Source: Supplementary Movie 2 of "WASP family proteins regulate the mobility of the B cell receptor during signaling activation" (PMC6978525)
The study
The authors place primary mouse spleen B cells on supported lipid bilayers coated with an antibody fragment that binds and activates the B cell receptor. They track single receptor molecules and image actin, and test what actin regulators do by using inhibitors and knockout mice.

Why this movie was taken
It compares actin in untreated and drug-treated cells. Both cells come from Lifeact-EGFP transgenic mice; the grey signal is Lifeact-EGFP, which labels actin filaments. Left panel (DMSO): carrier control. Right panel (Wisko): wiskostatin, an inhibitor of WASP family proteins, which switch on the actin nucleator Arp2/3; the methods give 10 µM for 1 h. Imaging is by instant structured illumination microscopy (about 150 nm lateral resolution) of the cell on the bilayer. Frames are 2 s apart; the printed clock runs from 2 to 90 s. The clock's zero relative to first contact is not stated for the movie (the related figure starts 5 min after spreading began). Scale bar 3 µm.

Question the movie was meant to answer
How is actin arranged in these cells, how does it change over time, and does wiskostatin make a difference?

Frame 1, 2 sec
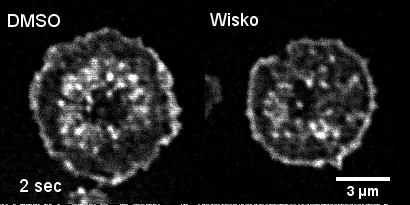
A mouse B cell has spread flat on an activating bilayer, and Lifeact-EGFP reports the actin filaments on its contact face. From other work, B cell receptor engagement recruits WASP family proteins, which switch on Arp2/3 to nucleate branched actin. At the margin, this polymerisation pushes the membrane outward, while the cortical network beneath restrains receptor diffusion and so tunes signalling. In B cells wiskostatin blocks N-WASP but can raise WASP activation (PMC10715734), so the comparison asks which structures, and which of their movements, depend mainly on the N-WASP step.

Both cells are already spread, so the movie probes maintenance and turnover rather than first contact. The control cell, roughly 8 µm across, has an uneven, ruffled actin rim, a dimmer zone inside it, and many bright foci, some joined by hazier actin, encircling an actin-poor centre. This resembles a mature B cell contact, where actin clears centrally; similar foci on antigen-bearing membranes are Arp2/3-built (PMC6917489), so these probably are too. The wiskostatin cell, about 7 µm across, keeps a continuous, slightly thinner and smoother rim with a notch. Its foci are fewer, but it is smaller; the clearer difference is that fewer are bright and they are scattered rather than ringed. So the inhibitor has not abolished either structure. One cell per condition cannot separate a drug effect from cell-to-cell variation, and a still frame says nothing yet about turnover.

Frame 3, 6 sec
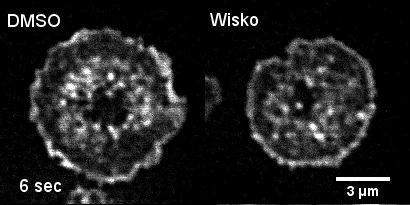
The control cell is actively remodelling its margin. In 4 s one stretch of its edge pushes out a broad lobe by roughly 0.3–0.5 µm, filled with diffuse Lifeact signal, and a second stretch on the adjoining shoulder bulges by about 0.4 µm. The rim between them stays behind as a dense band, leaving a sharp step. Locally switched-on Arp2/3 branching probably drives these lamellipodium-like advances, while actin in the lagging segment may be compacting or folding into a ruffle.

The foci around its actin-poor centre behave unequally: one compact focus and an elongated one persist, another bright focus fades, and others brighten nearby. Some actin patches thus assemble or disassemble within seconds, though movement out of the focal plane could contribute.

The wiskostatin-treated cell holds its outline and notch; only a small marginal spike disappears. Its foci still change, with one brightening near the margin. Over this short interval, the clearer contrast is in edge protrusion, consistent with reduced WASP-family activity, but a quiet moment in this one cell could look the same.

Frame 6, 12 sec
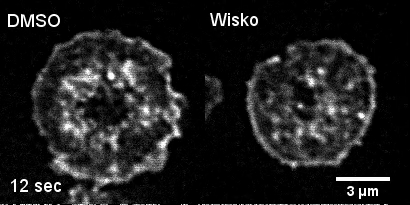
The control cell does not hold its new lobe. The lobe starts drawing back within about 2 s, and by 12 s its diffuse actin has become a dense, crinkled edge with a faint curl outside. The protrusion was therefore a brief probe of the bilayer. Poor adhesion or actin retrograde flow probably let the membrane fold back into a ruffle. Elsewhere, a dense rim segment near the neighbouring cell thickens and then spreads into a broader, more diffuse lobe, and farther along the rim, beyond the neighbour, another diffuse lobe advances steadily by about 0.4 µm. Protrusion thus shifts around the margin.

Inside, separate foci give way to elongated, linked streaks beside the actin-poor centre, while one compact focus persists throughout. Filaments probably grow out from or bundle between foci, though merging patches could look similar.

The wiskostatin-treated cell largely keeps its outline; actin brightens at one lip of its notch. Its foci still turn over, with a bright central-side pair fading and one near the margin persisting, but no comparable streaks form in this interval.

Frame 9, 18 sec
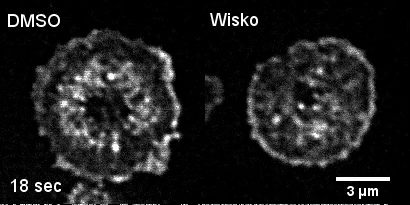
The control cell keeps redistributing its actin, both at the edge and inside. The crinkled margin left by the retracted lobe straightens into a dense, continuous band over about 4 s, and the rim beyond it thickens. Ruffled membrane has probably settled back as cortical actin compacted. On the opposite side the rim becomes broader and more diffuse, so protrusive activity probably continues there.

Under the actin-poor centre, a faint branched streak brightens, resolves into two beads and ends as one intense focus at its outer end, all within 6 s. Local nucleation or filament condensation could both do this. Other linked streaks loosen into a finer mesh with short arcs and small gaps, so those links were transient, while the long-lived compact focus persists.

The wiskostatin-treated cell is not static: the bright notch lip dims and the adjoining edge bulges slightly. Its marginal focus fades within 4 s, while another builds up on the opposite side and a central one persists. Focus turnover therefore continues under the drug, with less edge remodelling than in the control.

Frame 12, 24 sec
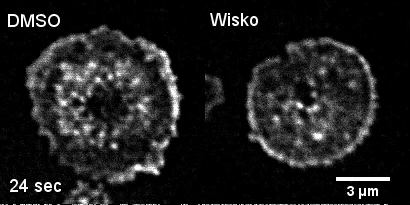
The control cell launches another protrusion while an older one collapses, so its margin is cycling rather than simply spreading. On the side away from the neighbouring cell, a diffuse lobe advances by roughly 0.6 µm, fairly steadily from 18 to 24 s, then gains a thinner, denser edge. Arp2/3-driven branching probably powers the push. The broad lobe nearer the neighbour does the reverse: its edge draws in by about 0.3 µm, its interior actin thins and dense bands appear along its borders, probably as the membrane folds or filaments compact.

Inside, the streak behind the intense focus fades first, and the focus then dims. The long-lived compact focus weakens too, and a curved strand bordering the actin-poor centre lasts until 22 s, then breaks into patches. The centre itself stays clear, so the overall pattern outlives its parts.

The wiskostatin-treated cell smooths a shallow dent beside its notch but sends out no comparable lobe. One focus condenses and brightens while a central pair persists, so local actin assembly or clustering continues despite the drug.

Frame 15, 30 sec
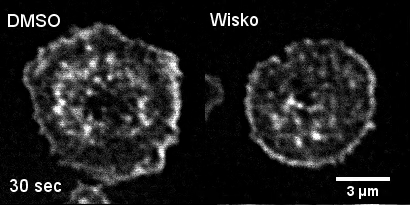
The control cell is turning a dense rim back into a spreading edge. Over about 6 s, one shoulder of its margin advances steadily by roughly 0.5 µm while its compact actin band broadens into a diffuse one, consistent with renewed branched polymerisation. The broad lobe near the neighbour, which seemed to be collapsing, is instead partly re-spreading: its bright bands dim and a smooth, thin actin border forms, although a dense band remains at its outer corner.

Beside the actin-poor centre, one focus becomes two by 28 s, and by 30 s they form a curved strand about 1.5 µm long. Filaments probably grow or bundle between foci, while the intense focus noted earlier disappears.

The wiskostatin-treated cell now does something similar: its central foci, one of which has held the same position since 2 s, join into a branched streak nearly 2 µm long. Linking of foci into strands is therefore not confined to the control. In other B cells formins build the fibres between foci (PMC6917489), so this step may not need WASP activity. The margin shows only a dimming notch lip and a small spike, so edge protrusion remains the clearer contrast.

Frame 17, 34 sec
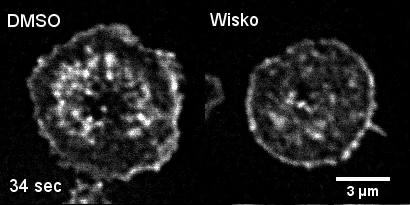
The wiskostatin-treated cell now protrudes, but as a thin spike. The small marginal spike seen at 30 s lengthens through 32 s to about 1 µm by 34 s and contains Lifeact signal, like a filopodium. In other cells, formins or Ena/VASP can build such linear bundles without WASP-driven branching. A projection swinging into focus could look similar. The contrast is therefore in the kind of protrusion, broad versus narrow, rather than its presence. The notch also closes, between 32 and 34 s, and the central branched streak shortens to a bright zigzag.

The control cell's advancing shoulder stalls, and a new diffuse lobe pushes out by about 0.5 µm from the crest beside it. Diffuse actin also fills the indentation beside its dense outer corner, probably by renewed branching. On the opposite flank, a folded margin thins and draws in by roughly 0.2–0.5 µm, so advance and retreat are again local.

Inside, two control foci join at 32 s and partly separate by 34 s, while the curved strand breaks up. One small focus brightens within the actin-poor centre, so clearing there does not exclude local actin assembly.

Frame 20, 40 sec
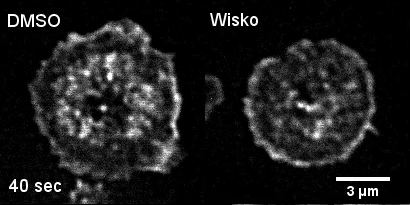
The control cell completes another push-and-fold cycle at its margin. The new crest lobe swells outward and sideways from 34 s, its flank advancing by roughly 0.6–0.7 µm by 40 s with a dense actin patch behind the new edge at 36 s. The shoulder beside it meanwhile draws in by about 0.4 µm. By 40 s the diffuse lobe has sorted into bright borders around a dimmer gap, as expected if branched assembly slackens and filaments compact or the membrane ruffles. At the dense corner near the neighbour, a faint fringe spreads beyond the bright band, as a new lamellipodium or loose ruffle would.

Beside the actin-poor centre, a curved strand becomes a hooked loop and then a hazy mesh, while the central focus brightens to 38 s and persists.

The wiskostatin-treated cell's spike shortens to roughly 0.6 µm, by retraction or tilting out of focus. Its notch reopens and its rim grows more scalloped, so the closure at 34 s was temporary. Its margin thus remodels too, but without a broad lobe. Its central zigzag straightens into a short bar, so actin rearrangement persists under the drug.

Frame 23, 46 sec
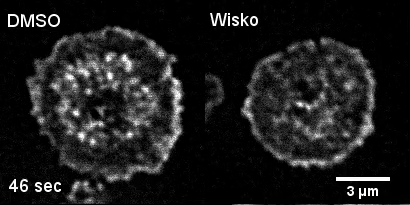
The control cell evens out its margin by retracting in one place while spreading in another. The crest of its lobe folds into bright patches at 42 s and draws in by roughly 0.5 µm by 46 s, while the adjoining flank advances steadily and fills the step, leaving a smooth arc with a dense actin border. Branched assembly probably continued along the flank as the crest lost adhesion or pushing force. The fringe at the corner near the neighbour has gone by 44 s, so it was brief, more like a loose ruffle than a sustained lamellipodium.

Inside, hazy actin opens into a ring nearly 2 µm across by 44 s and blurs by 46 s, while a compact focus nearby persists. The focus in the actin-poor centre dims.

The wiskostatin-treated cell's spike shrinks to a stub by 44 s and merges with a thickened rim. Its old notch nearly closes as a narrow slit opens beside it, and its central bar extends into a curved strand. Local reorganisation thus continues without a broad lobe.

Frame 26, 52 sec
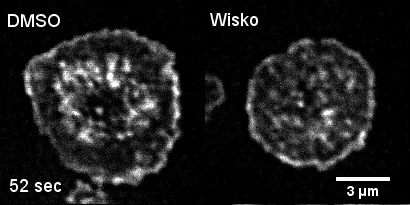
The control cell reopens protrusion on a previously ragged flank. On the side opposite its dense straight rim, short marginal points blur into diffuse actin at 48 s, then a broad lobe advances by roughly 0.4 µm, mostly by 50 s, and gains a dense outer border by 52 s. Branched assembly probably drives the push, and filaments then compact as it slows. The flank below it smooths without clearly advancing. Near the neighbour, diffuse actin fills the marginal step by 48 s, then breaks into bright patches, probably as the new edge ruffles.

Around its actin-poor centre, foci join into a thick radial bar, and hazy actin condenses into a dense patch beside a curved strand. The central focus re-brightens, so its dimming at 46 s was temporary.

The wiskostatin-treated cell loses its central strand by 48 s, and a bright focus forms nearby by 50–52 s. The rim segment between its notches bulges into a small rounded lip and its spike stub flattens, so limited, WASP-independent or residual protrusion probably continues.

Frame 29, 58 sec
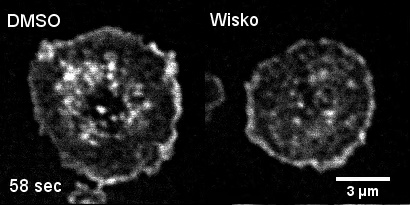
The control cell pulls back the lobe it pushed out at 48–52 s while its actin and protrusion shift to the shoulder beside it. The lobe's dense outer border thins by 56 s as the shoulder thickens with diffuse actin and bulges; by 58 s the shoulder stands out by about 0.5 µm as a crumpled, bright clump and the lobe's outer edge has drawn in about 0.3 µm. A local push, then loss of adhesion and folding, probably gathered the actin into a ruffle. A similar dense fold appears on the opposite shoulder from 56 s, while the rim between them rounds out slightly. Beside the neighbour, the patchy margin compacts into a continuous band.

Around its actin-poor centre, the radial bar resolves into separate beads by 56 s, so it was transient, although one bead sits where the compact focus has stayed since 2 s. The central focus brightens through 56 s and persists, indicating a longer-lived assembly site.

The wiskostatin-treated cell's rounded lip flattens and dims between 56 and 58 s without crumpling, and its brightest focus fades as a hazier cluster brightens. Its actin still turns over, with smaller edge movements.

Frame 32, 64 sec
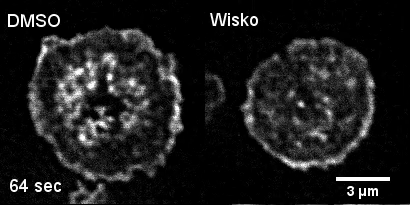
The control cell turns one of its dense folds back into protrusion. On the shoulder away from the clump described at 58 s, the bright fold breaks into beads by 60 s, broadens by 62 s, then advances as a diffuse lobe by roughly 0.4 µm by 64 s. Renewed branched assembly probably drives this, though unfolding of stored membrane could contribute. The opposite clump thins into a pointed corner with a narrow, taut-looking edge.

The focus in its actin-poor centre loses roughly half its contrast from 62 s and links to branched streaks beside it, so even a site that has lasted about 30 s keeps exchanging or rearranging its actin. Nearby, a patch reorganises into a ring about 1 µm across, while two beads of the old radial bar persist; one marks the compact focus present since 2 s.

The wiskostatin-treated cell smooths its far rim as a gap reopens beside a rounded lip and a tiny spike appears. Its central focus persists and a short curved streak forms, so its interior actin keeps rearranging while its margin moves less.

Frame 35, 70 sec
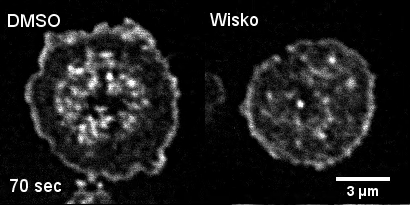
The control cell's new lobe ruffles before it can settle, while protrusion starts at another site. The shoulder lobe is broad, smooth and diffuse at 66 s, then breaks into points by 68 s. By 70 s these points reach about 0.5 µm beyond the 64 s margin, with dense actin patches behind them, and diffuse actin thickens along the edge toward the opposite pointed corner. Branched assembly probably keeps pushing unevenly as poorly attached membrane folds back. On the flank below that corner, one segment bulges slightly while its neighbour draws in, leaving a step by 68 s. The marginal fold beside the ruffling lobe flattens as the adjoining dense rim thins.

Of the old radial bar's two beads, the long-lived one holds its place and brightness while the other spreads into haze, so neighbouring actin sites are regulated separately.

The wiskostatin-treated cell holds its outline and its gap. Its fixed central focus gains about a fifth in contrast, and its curved streak condenses into a focus by 68 s, so focal actin accumulation continues without broad protrusion.

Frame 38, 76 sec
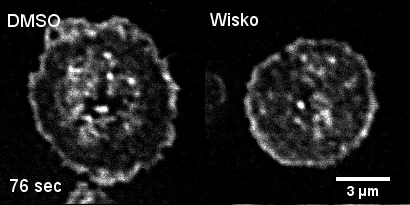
The control cell opens its largest recent protrusion while gathering actin at a central focus. Beside the pointed corner, the edge pushes out from 72 s and by 76 s has advanced roughly 0.8 µm as a broad, diffuse lobe. The corner holds its position and the lobe joins it by 74 s, enclosing a small actin-poor pocket. Branched assembly probably drives the advance, with the pocket a gap where new actin has not filled in. The adjoining ruffled points merge into a smoother edge. Near the neighbour, one segment thickens and advances as the dense fold beside it draws in.

An elongated focus in the actin-poor centre brightens strongly by 74 s, while many surrounding foci blur into haze. Actin thus accumulates at one site as others disperse, perhaps drawing on a shared monomer pool, although slight defocus could blur some foci.

The wiskostatin-treated cell keeps its outline and central focus. Its gap narrows by 76 s, and a branched cluster condenses near its centre, so its interior still rearranges without a broad lobe.

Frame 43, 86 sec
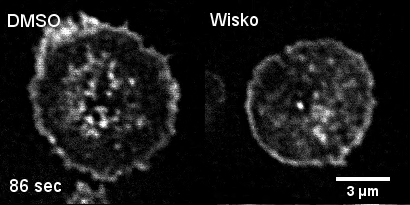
The control cell loads its new lobe with actin while its interior actin declines. Dense bands outline two actin-poor pockets at 78 s, one band running along the lobe's base. The corner pocket shrinks by 80 s as the other lengthens, and diffuse actin has filled almost all of both by 82–84 s, so the pockets were probably unfilled gaps, though membrane folding over them could look the same. By 86 s the lobe is a bright mass with a jagged outer edge, probably branched actin piling into a ruffle, and the adjoining flank has advanced about 0.4 µm and thickened. Elsewhere the cell gives ground: the crest on the lobe's other side, beside a thin spike that lasts from 78 s, draws in by about 0.5 µm, and the margin beyond the neighbour thins and retreats.

Inside, mean Lifeact signal falls by about a fifth in 10 s. The bright central focus breaks into a branched, beaded cluster by 80 s, and haze gives way to sharper foci and strands. The rim stays sharp and dims less, so defocus or bleaching alone is unlikely; foci may be disassembling, perhaps freeing subunits for the lobe.

The wiskostatin-treated cell's interior signal is nearly steady. Its gap reopens by 80–82 s and partly narrows, a small lip forms on the opposite rim by 84 s, its central focus persists and its branched cluster splits into patches.

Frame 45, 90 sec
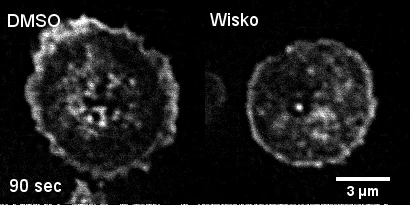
The control cell ends the movie still remodelling, converting its bright lobe into a narrower, folded margin. The lobe's actin evens out at 88 s, then by 90 s sorts into a bright band with a crumpled, patchy corner, probably as filaments compact and membrane ruffles. The adjoining flank becomes scalloped and advances by roughly 0.2 µm, while the opposite rim broadens, consistent with local branched assembly.

Beside its actin-poor centre, the beaded cluster holds a hooked shape around a tiny gap, and a neighbouring patch opens from a U into a hazy ring about 1 µm across. Foci farther out fade, and the interior has now lost about 40% of its Lifeact signal since 70 s while the rim has kept most of its own, so actin is being lost or redistributed from the interior.

The wiskostatin-treated cell nearly closes its gap and flattens the small opposite lip. Its central focus persists in the position it has held since 2 s, but nearby patches reorganise into a hazy arc.

Over 90 s, both interiors remodel at similar rates; broad protrusion and ruffling distinguish the control, whose edge moves by more than 0.3 µm within 6 s about seven times as often. This fits WASP-family activity supporting edge dynamics, but one cell per condition cannot establish it, nor does the movie measure signalling.

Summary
In B cells, receptor engagement recruits WASP family proteins, which activate Arp2/3 to build branched actin (known from other work). In this movie, both cells are already spread and keep an actin rim and interior foci for 90 s. Their contact areas stay near 55–62 µm² (control) and 42 µm² (treated), so local edge movements largely cancel.

The control cell's margin cycles. Broad, diffuse lobes push out by about 0.3–0.8 µm, then often fold into dense ruffles within seconds (6–12, 22–24, 34–46, 48–58 s). The largest advances from 72 to 76 s, fills with actin by 86 s and is crumpled by 90 s. Branched assembly probably drives the pushes. Inside, most foci, streaks and rings reorganise within seconds around an actin-poor centre that narrows. From 70 to 90 s the interior loses about 40% of its signal while the rim keeps most of its own and the lobe brightens; the remaining bright actin lies nearer the centre.

The wiskostatin-treated cell stays rounder. Its notch repeatedly opens and closes, and it extends one thin spike (30–44 s) and small lips, but no broad lobe. Its interior foci and strands still rearrange.

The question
The movie answers this partly. It clearly shows a peripheral rim and an interior population of foci and short-lived strands, both dynamic (2, 24, 46, 64, 90 s). The clearest difference is at the margin: edge shifts above 0.3 µm within 6 s occur at about 14% of positions in the control but 2% in the treated cell. Interior patterns change at similar rates in both, with correlation falling to about 0.55 over 10 s. The treated cell's detectable foci are about as dense, but fewer are bright and they do not form a ring around an actin-poor centre. That fits published work in which wiskostatin or N-WASP loss reduces inner foci (PMC10715734). A surviving rim could use WAVE2, which occupies the peripheral actin ring in B cells (PMC10705906). However, wiskostatin can raise WASP activation in B cells (PMC10715734) and probably has other targets (PMC2527559), and one cell per condition, no before-drug view and unknown display scaling prevent firm claims about effect size or cause.

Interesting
1. Each cell has a focus that stays within about 0.15 µm of one position throughout: one near the treated cell's centre, sometimes within a strand and brightest late, and one beside the control's actin-poor centre, dimming around 24–30 s. In other B cells on antigen-bearing membranes, most foci last under 5 s (PMC6917489). These could be anchored sites, such as adhesions, podosome-like structures or antigen uptake sites, that do not require wiskostatin-sensitive activity. Confidence: high for persistence, low for identity. Test: track many cells with cortactin, vinculin and receptor markers, adding Arp2/3 or formin inhibitors.

2. The control's interior dims as its largest lobe fills (70–90 s). Foci and lobe could compete for actin or Arp2/3, though coincidence or slight lifting of the interior remains possible. Confidence: moderate for the change, low for a link. Test: image actin and Arp2/3 with a membrane dye and interference reflection across many lobes.

3. The treated cell's rim repeatedly gaps in one region (2, 24, 46, 64 s). This could mark weak adhesion, a membrane fold or failed cortical repair. Confidence: moderate for recurrence, low for cause. Test: a membrane dye with interference reflection microscopy.

4. The control's actin opens into transient rings, 1–2 µm wide (42–46, 60–64, 88–90 s). They could be small actin waves or enclose receptor clusters, though chance arrangements remain possible. Confidence: low. Test: two-colour imaging with receptor and clathrin, compared against randomised foci.

